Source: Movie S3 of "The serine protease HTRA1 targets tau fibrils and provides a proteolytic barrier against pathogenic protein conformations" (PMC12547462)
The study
The authors use purified proteins, mass spectrometry and live imaging of cultured human SH-SY5Y neuroblastoma cells to examine how HTRA1 and tau fibrils interact.

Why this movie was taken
Cells were given DyLight 488-labelled tau seeds (sonicated recombinant tau fibrils, 150 nM) 24 h earlier, then proteolytically active recombinant HTRA1 labelled with DyLight 633 (50 µg/ml) in the medium. A PBS-treated control is a separate movie. One panel: tau is white and CellTracker, a whole-cell stain, is cyan. The legend describes HTRA1 as red, but the frames seen carry no HTRA1 label, so the match to the HTRA1-treated movie rests on file order and caption. Spinning disk confocal, 40x objective; images every 5 min for 2 h, then every 15 min. The printed clock runs from 00:00 to 29:30 h:min (the legend says 30 min). Whether clock zero is the moment of HTRA1 addition is unsure. No scale bar is visible in the frames seen.

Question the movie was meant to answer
What happens to the tau signal in seed-containing cells over time when active HTRA1 is supplied from outside?

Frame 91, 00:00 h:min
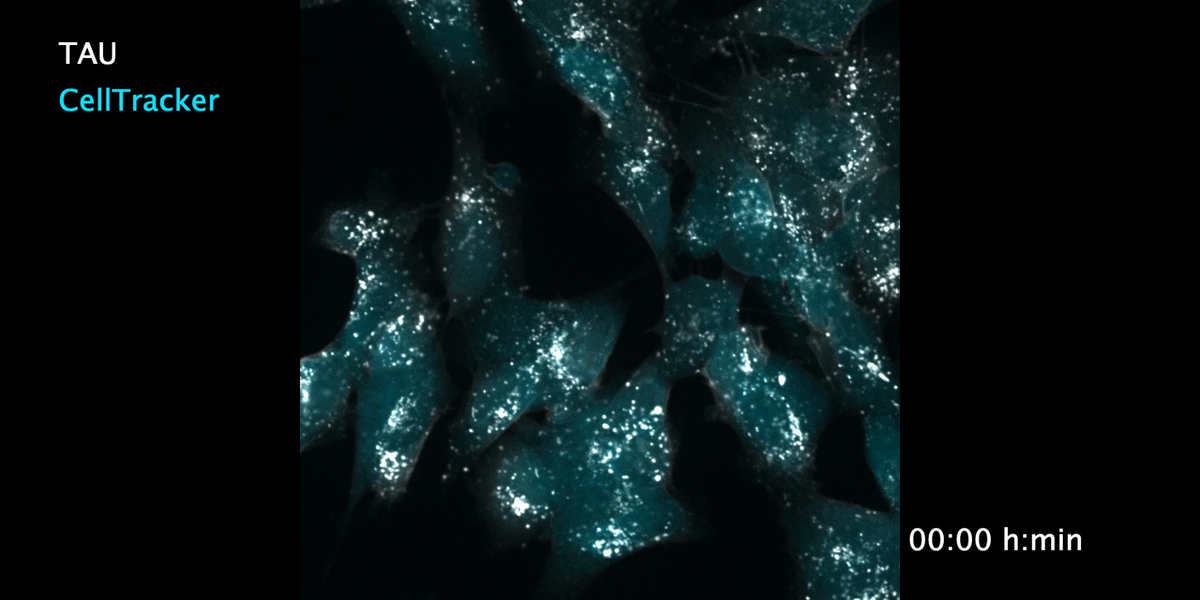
These SH-SY5Y neuroblastoma cells have loaded themselves with tau seeds, and most now hold dozens of discrete tau puncta. In other work, tau fibrils bind heparan sulfate proteoglycans at the cell surface, are endocytosed and travel toward lysosomes, which break them down slowly; some seeds may escape and template the misfolding of cytosolic tau. The puncta here fit that route: many crowd into dense clusters deep in the cell body, probably beside the nucleus where late endosomes and lysosomes gather, while smaller ones scatter toward the periphery. Faint tau along some cell margins suggests that a fraction is still surface-bound, and the cell-free gaps hold almost none. No organelle marker confirms these compartments.

HTRA1 is a trimeric, ATP-independent serine protease that, in purified systems, can loosen and cleave tau fibrils. The experiment asks whether enzyme supplied outside can reach this stored tau and reduce it. Because the dye is attached to tau, falling signal could mean proteolysis and loss of labelled fragments, but also secretion, dilution by division or bleaching.

The cells look healthy at this point, spread and elongated, in contact with neighbours and retaining CellTracker throughout their cytoplasm. Tau load varies between cells, so each is best compared with itself. HTRA1 is not visible, so its uptake cannot be judged.

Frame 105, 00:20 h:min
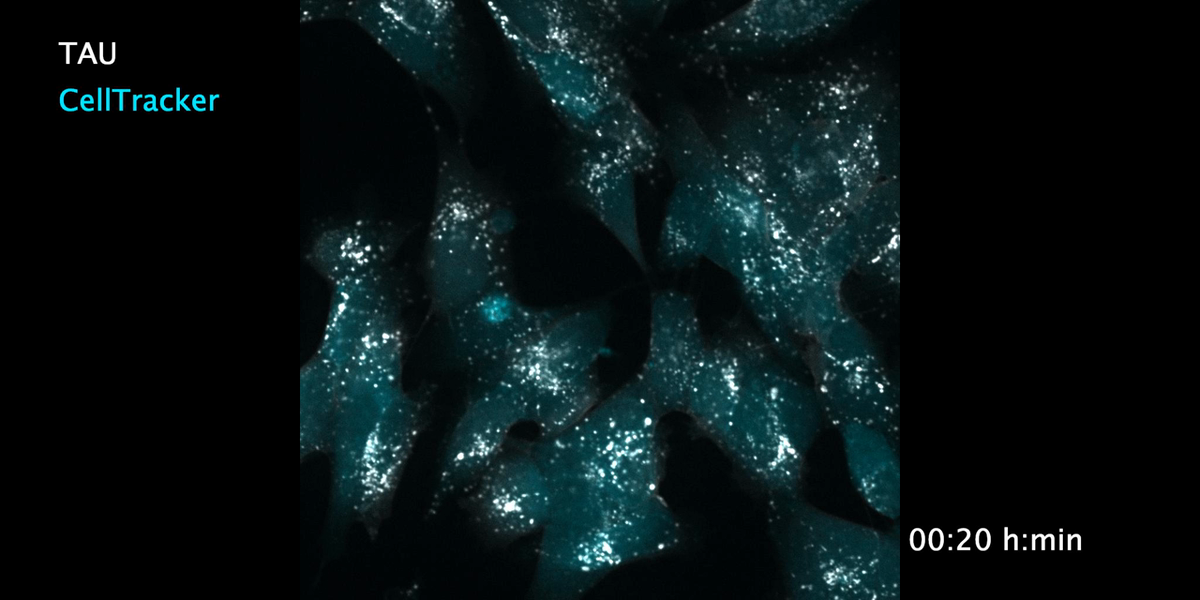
The cells are mostly moving their stored tau around, while the total tau signal starts to slip. Puncta shift within each cell from one time point to the next: the dense cluster in the central cell loosens into a more scattered group, and in the elongated cell to its left, separate clumps form a longer streak. This fits endosomes and lysosomes being carried along microtubules by dynein and kinesin. Most heavily loaded cells keep many bright puncta, yet tau over the field is already about 9% lower, and the faint tau between puncta dims too, while CellTracker holds steady and PBS-treated cells show almost no change. A slight softening of focus could contribute. HTRA1 taken up by endocytosis would generally need tens of minutes to reach late compartments, so this first dip need not be its action on stored tau.

The neighbouring cells stay spread and retain CellTracker while their edges are remodelled. A rounded, lobed, CellTracker-rich body arrives in the cell-free gap by 00:10 and lies over or against the central cell by 00:20. It is probably a drifting apoptotic fragment, carries little evident tau, and alone does not indicate toxicity.

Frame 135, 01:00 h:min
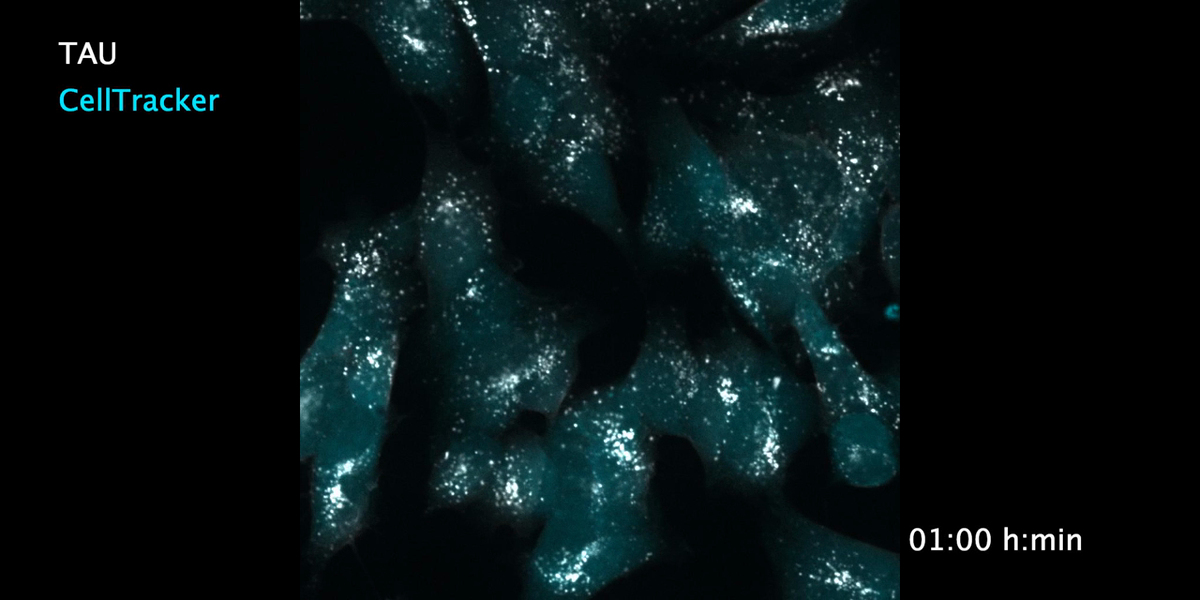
The cells are gathering their stored tau into fewer, tighter groups, and the total tau signal is falling as they do so. In the broad cell below the central one, puncta that were spread across the upper body draw into a compact cluster; the lower group in the elongated left-hand cell also condenses, while the central cell's cluster becomes a band. This gathering probably reflects dynein-driven transport of late endosomes and lysosomes inward, perhaps with some fusing. Gathering alone would conserve the signal, but tau over the field is now about 18% below its starting level, against about 5% in PBS-treated cells, with CellTracker unchanged. HTRA1 could be contributing, yet it is early for swallowed enzyme to reach most stored tau, and focus or bleaching may explain part of the fall.

The cells remain motile and CellTracker-filled. Near the right edge, a tau-studded cell narrows against a smoother, rounded neighbour that has its own outline and only a faint tau cluster, so these are probably two cells in contact, one migrating or pulling back. The CellTracker-rich fragment is gone from the central cell by 00:30, so it was passing over rather than being engulfed.

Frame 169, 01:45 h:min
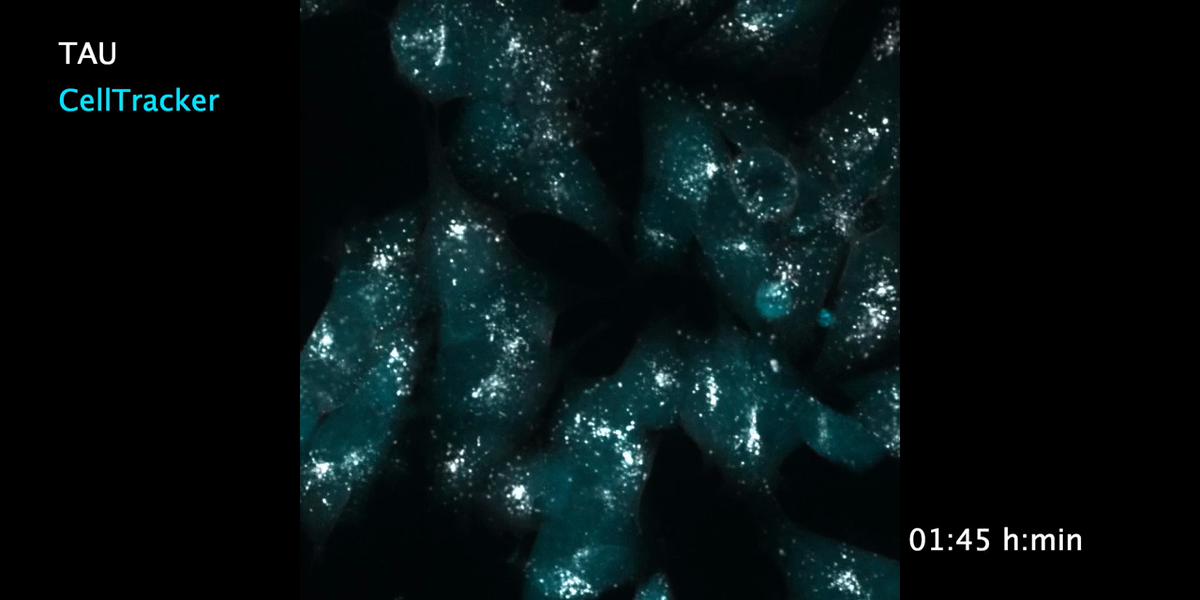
One cell in the right-hand group is entering division, while its neighbours change shape and part. It rounds up from 01:35; by 01:45 its tau puncta are pushed out around its rim and a dark bar crosses its centre. Condensed chromosomes lined up at metaphase would exclude both CellTracker and vesicles in this way, so mitosis is the best reading, although no chromatin marker confirms it. The cell at the upper left also becomes rounder.

Near the right edge, the thin connection between the tau-studded cell and the cells above breaks by about 01:15 to 01:20. Its upper part draws back into a compact, CellTracker-rich ball carrying puncta, while the smooth neighbour, now with a clear tau band, lengthens. Actomyosin contraction probably drives this retraction.

Bright clusters persist as bands and groups, consistent with continued vesicle transport, but total tau has dropped to a little under four fifths of its starting level while PBS-treated cells keep about nine tenths. HTRA1 action inside these compartments is possible but not shown, since the enzyme is not imaged.

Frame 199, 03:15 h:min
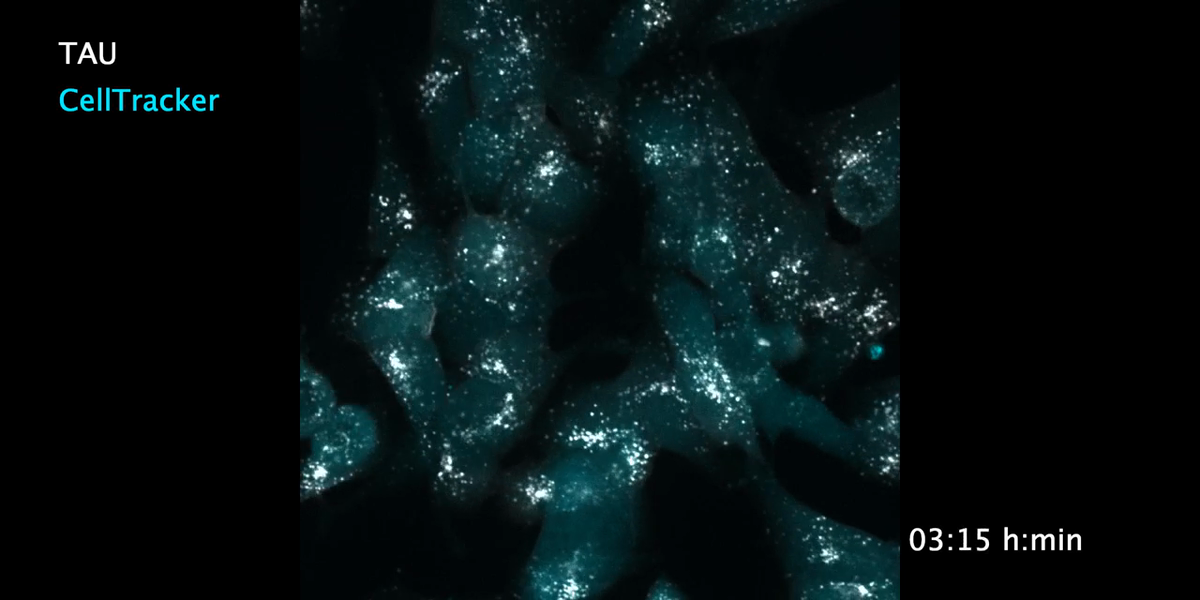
The rounded cell in the right-hand group divides and shares its tau between two daughters. It elongates at 01:55 with a dark patch toward each end, as separating chromosomes would leave, pinches at its middle by 02:00, and by 02:15 is two cells with a small gap at their junction. Puncta lie in both halves and between the dark patches, so vesicles are partitioned without being cleared. The daughters have flattened into the group by 02:30.

The left-hand group pulls apart: its upper part narrows around a tau cluster by 02:30, a bright tau streak forms below, and by 03:15 a gap separates it from a lobed, tau-rich body at the field's edge. The central "cell" now looks like at least two overlapping cells, because a rounded upper body with its own cluster becomes distinct from a lower part bearing two. The CellTracker-rich ball dims from about 02:45, by leakage, flattening or focus change.

Total tau is now about 30% below its starting level, against about 15% in PBS-treated cells, while CellTracker has barely changed here. Loss of tau from these cells is therefore becoming likely, though its cause is not visible.

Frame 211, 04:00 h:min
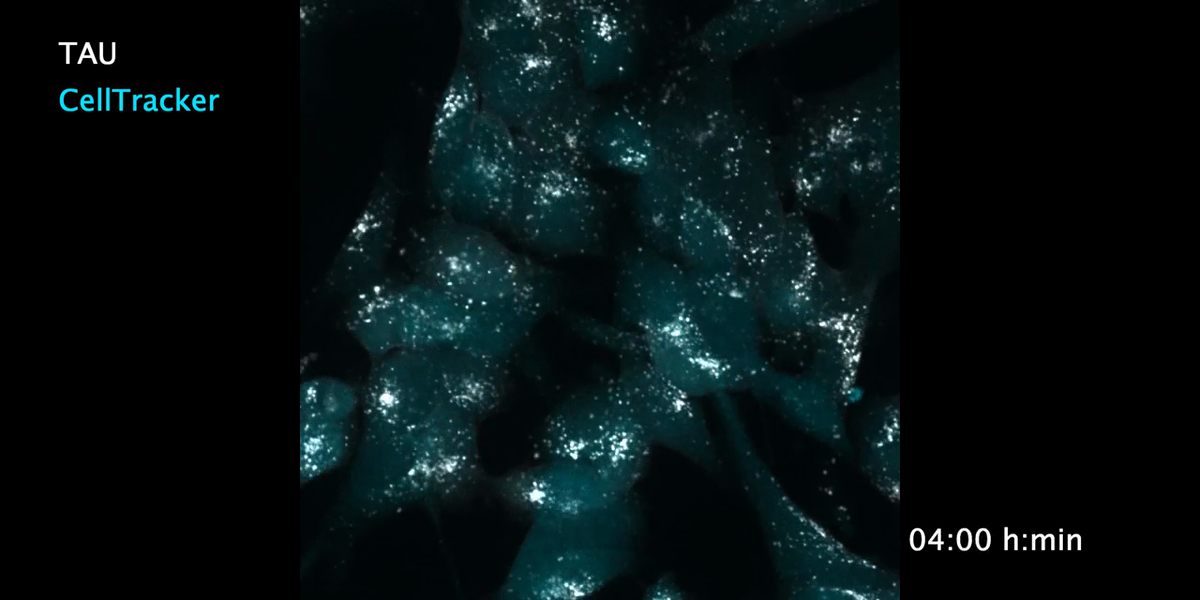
The cells are still exchanging contacts and redistributing their tau, while its total creeps down. The rounded upper cell of the central group is briefly tethered to its neighbour above and more compact at 03:30. By 03:45 it has spread sideways and its tight cluster has loosened, and the tether is no longer evident by 04:00. This probably reflects changing adhesion and actomyosin tension, with tau-bearing organelles spreading out as the cell flattens. A boundary now separates this upper group from the cells below, supporting the idea of overlapping cells.

Right of the gap, the elongated tau-rich cell broadens and its streak splits into two groups, while a thin process crosses the gap beside it by 04:00. Near the right edge, another cell gathers tau into a tapering end.

Bright puncta persist in most cells, but total tau is now about a third below its start, while PBS-treated cells hold at about 85%. In the same study's movie with a proteolytically inactive HTRA1, the enzyme first becomes detectable in tau-holding compartments at about 4 h. If uptake here is similar, HTRA1 is only now reaching stored tau in quantity, and some of the earlier loss may have another cause.

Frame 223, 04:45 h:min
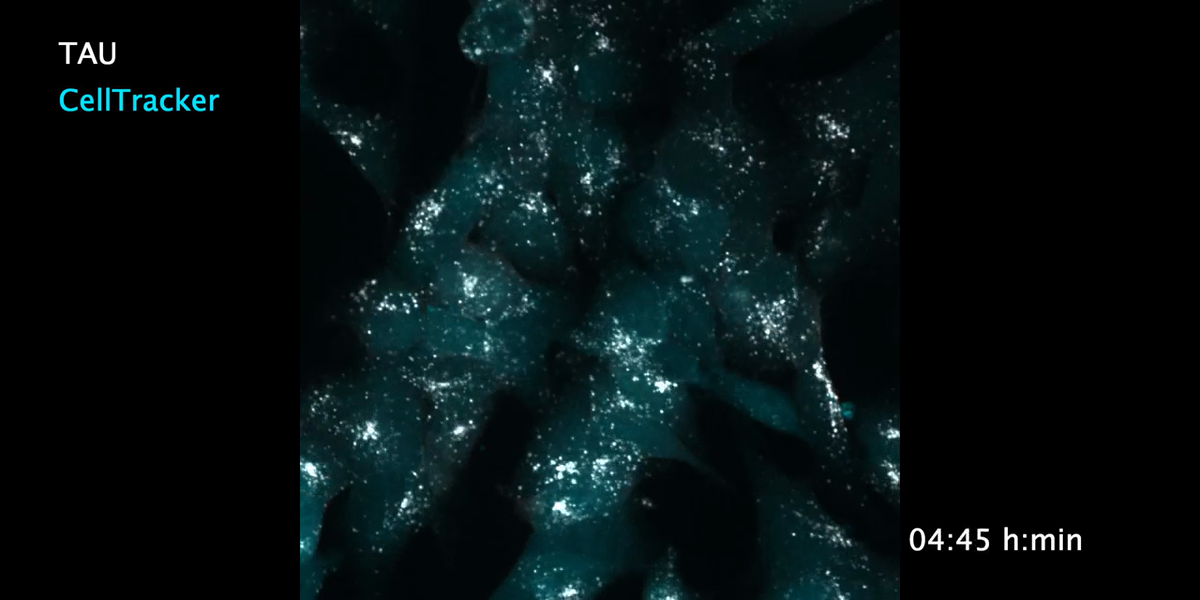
The cells are closing old gaps, opening new ones and regrouping their tau, which continues to decline slowly. The upper group presses down onto the rounded central cell by 04:30, nearly closing the cleft between them. By 04:45 it has split around a small new gap into a leaning left-hand cell with a compact tau cluster and a tapering right-hand cell with a smaller one. Contact remodelling and actomyosin tension probably drive this.

On the right, one cell gathers scattered puncta into a central cluster, probably by inward organelle transport, while its neighbour's tapering end narrows into a tau-filled strand. The long process toward the lower right is no longer traceable from 04:30, through retraction or loss of focus. The thin process across the gap also fades, so that contact was brief.

At the top, a cell rounds up by 04:30 with puncta pushed to its rim around a darker centre. That resembles a mitotic cell, in which condensed chromosomes exclude vesicles, although detachment or injury remains possible. Total tau is now about two thirds of its start, against just over four fifths in PBS-treated cells, while CellTracker is unchanged, so the cells are losing tau signal rather than only moving it.

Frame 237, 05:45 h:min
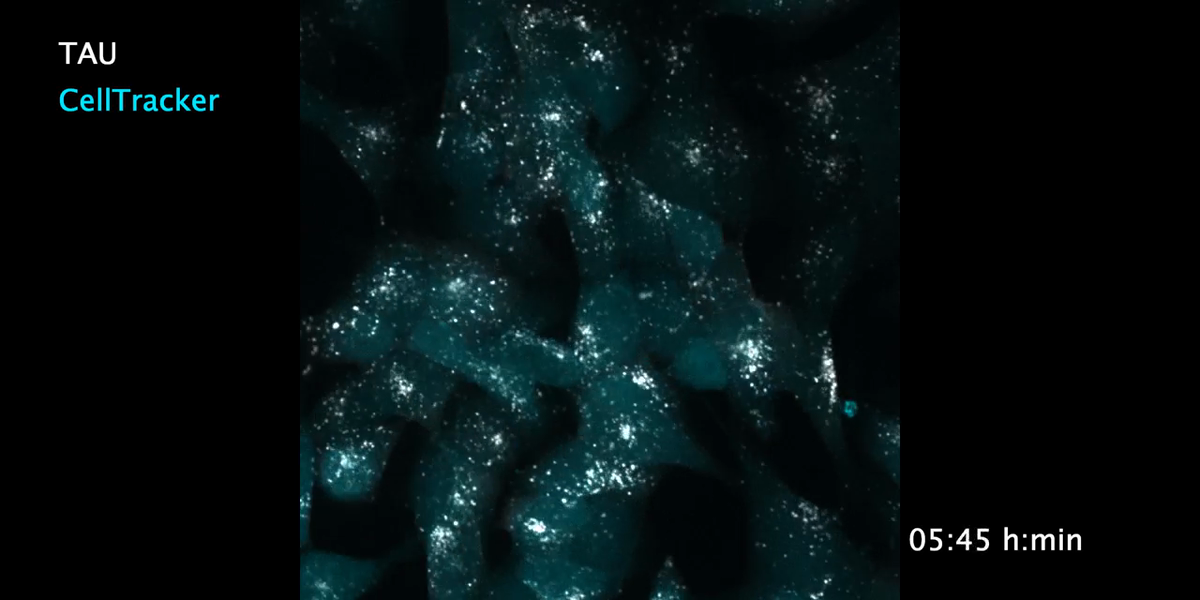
The cells are breaking up and remaking their contacts, and tau keeps falling as they carry it about. The leaning left-hand cell's cluster moves down at 05:00 and appears to join the rounded central cell in an arched group by 05:15, as a gap opens beneath the upper cells. From this group, two cells elongate toward the heavily loaded middle cell by 05:45. Puncta strung along their length suggest vesicles redistributing along aligned microtubules.

At the top, the rounded cell shows two separate dark patches at 05:00, as chromosomes moving apart would leave, and by 05:15 it has flattened into elongated cells with fresh tau clusters. It has probably divided, although its daughters are not clearly outlined. At the lower left, the once-continuous group splits, and a tau-rich cell rounds into a CellTracker-rich ball by 05:30; early mitosis or detachment is possible.

On the right, the tau-filled strand shortens while its neighbour's cluster tightens. Total tau is a little over 60% of its start, against nearly 80% in PBS-treated cells, and CellTracker has not changed. Division cannot lower a whole-field total by itself, so degradation, release or bleaching must contribute, and HTRA1 is a candidate.

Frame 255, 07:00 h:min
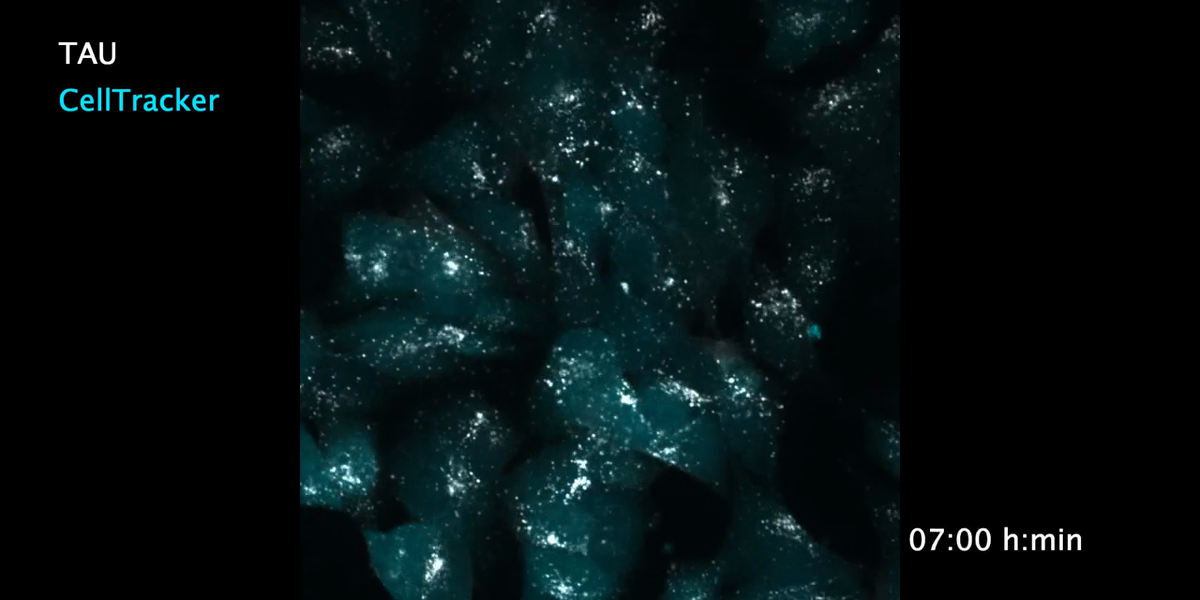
The cells are pulling back extensions and compacting, and their remaining tau comes back with them. The tau-filled strand on the right shortens and is gone by 06:30. Its puncta then form a rounded group in the cell above by 07:00, as expected if contraction of the tapering end carries its vesicles back into the body. The small CellTracker-rich fragment moves up with this end, so it is probably stuck to it.

The two cells reaching toward the middle cell lose contact by 06:00, leaving blunt ends, and by 07:00 a flatter band with a tau streak lies there. Above them, the arched group tightens into two lobes by 06:45, then broadens, keeping both tau clusters throughout. The lower-left ball stays round throughout with puncta packed inside it, and at 07:00 a neighbour presses against it; an hour and a half of rounding without division makes ordinary mitosis less likely.

Across the field, tau is down to about 57% of its starting signal, while PBS-treated cells have levelled off near 80%. CellTracker remains at its starting level here, so loss of cells or of focus does not explain the difference. The timing suits enzyme arriving by endocytosis, but HTRA1 itself is not imaged.

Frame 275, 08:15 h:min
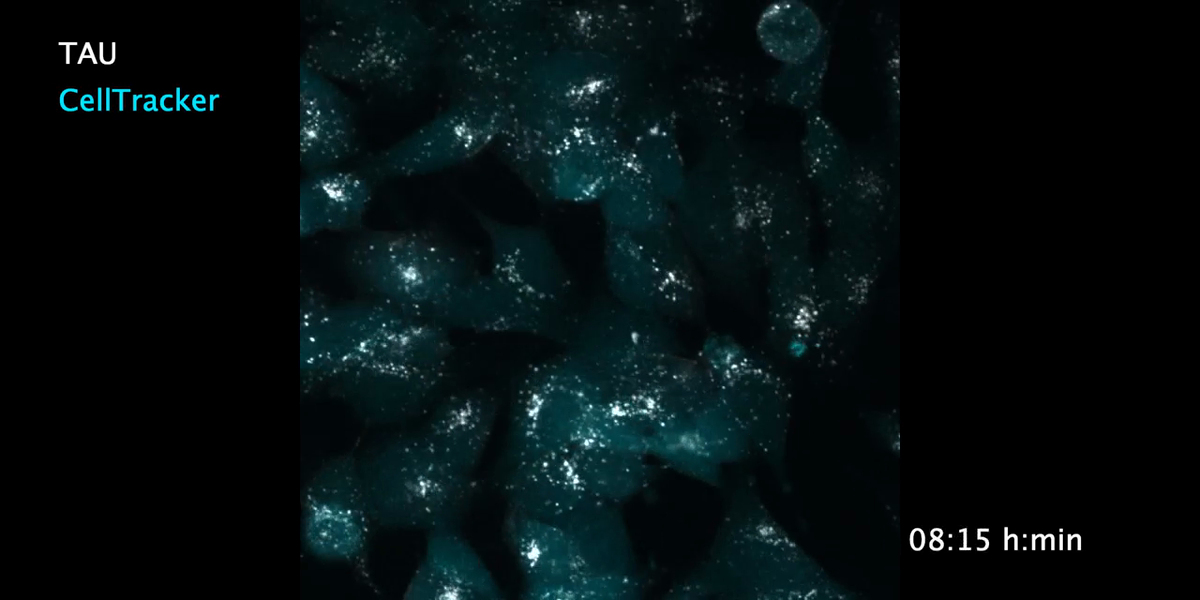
The cells are separating and rounding, and by now about half of their tau signal has gone. The two-lobed arched group resolves into two cells: the left lobe narrows from 07:15, stretches away by 07:45 and sits apart near the field's edge by 08:00. Each keeps a compact tau cluster, as expected if vesicles gather around each cell's own microtubule-organizing centre. Other contacts retract as well, opening gaps through the upper group.

At the upper right, an elongated cell narrows at 07:45 and is a smooth sphere by 08:00, with fine puncta scattered through it, a darker band across its centre and a thin stalk below. Chromosomes lined up for mitosis would give that band, though no chromatin marker confirms it. The lower-left ball remains round.

The middle cell's tau band loosens, then forms a streak again, while puncta by the attached fragment condense, so transport continues. Over the field, tau is close to half its starting level, against about 80% in PBS-treated cells, and bright puncta have fallen by nearly half while dim ones are as numerous as at the start. That is what shrinkage of fibril-loaded vesicles' contents would look like, whether by HTRA1 or by lysosomal enzymes.

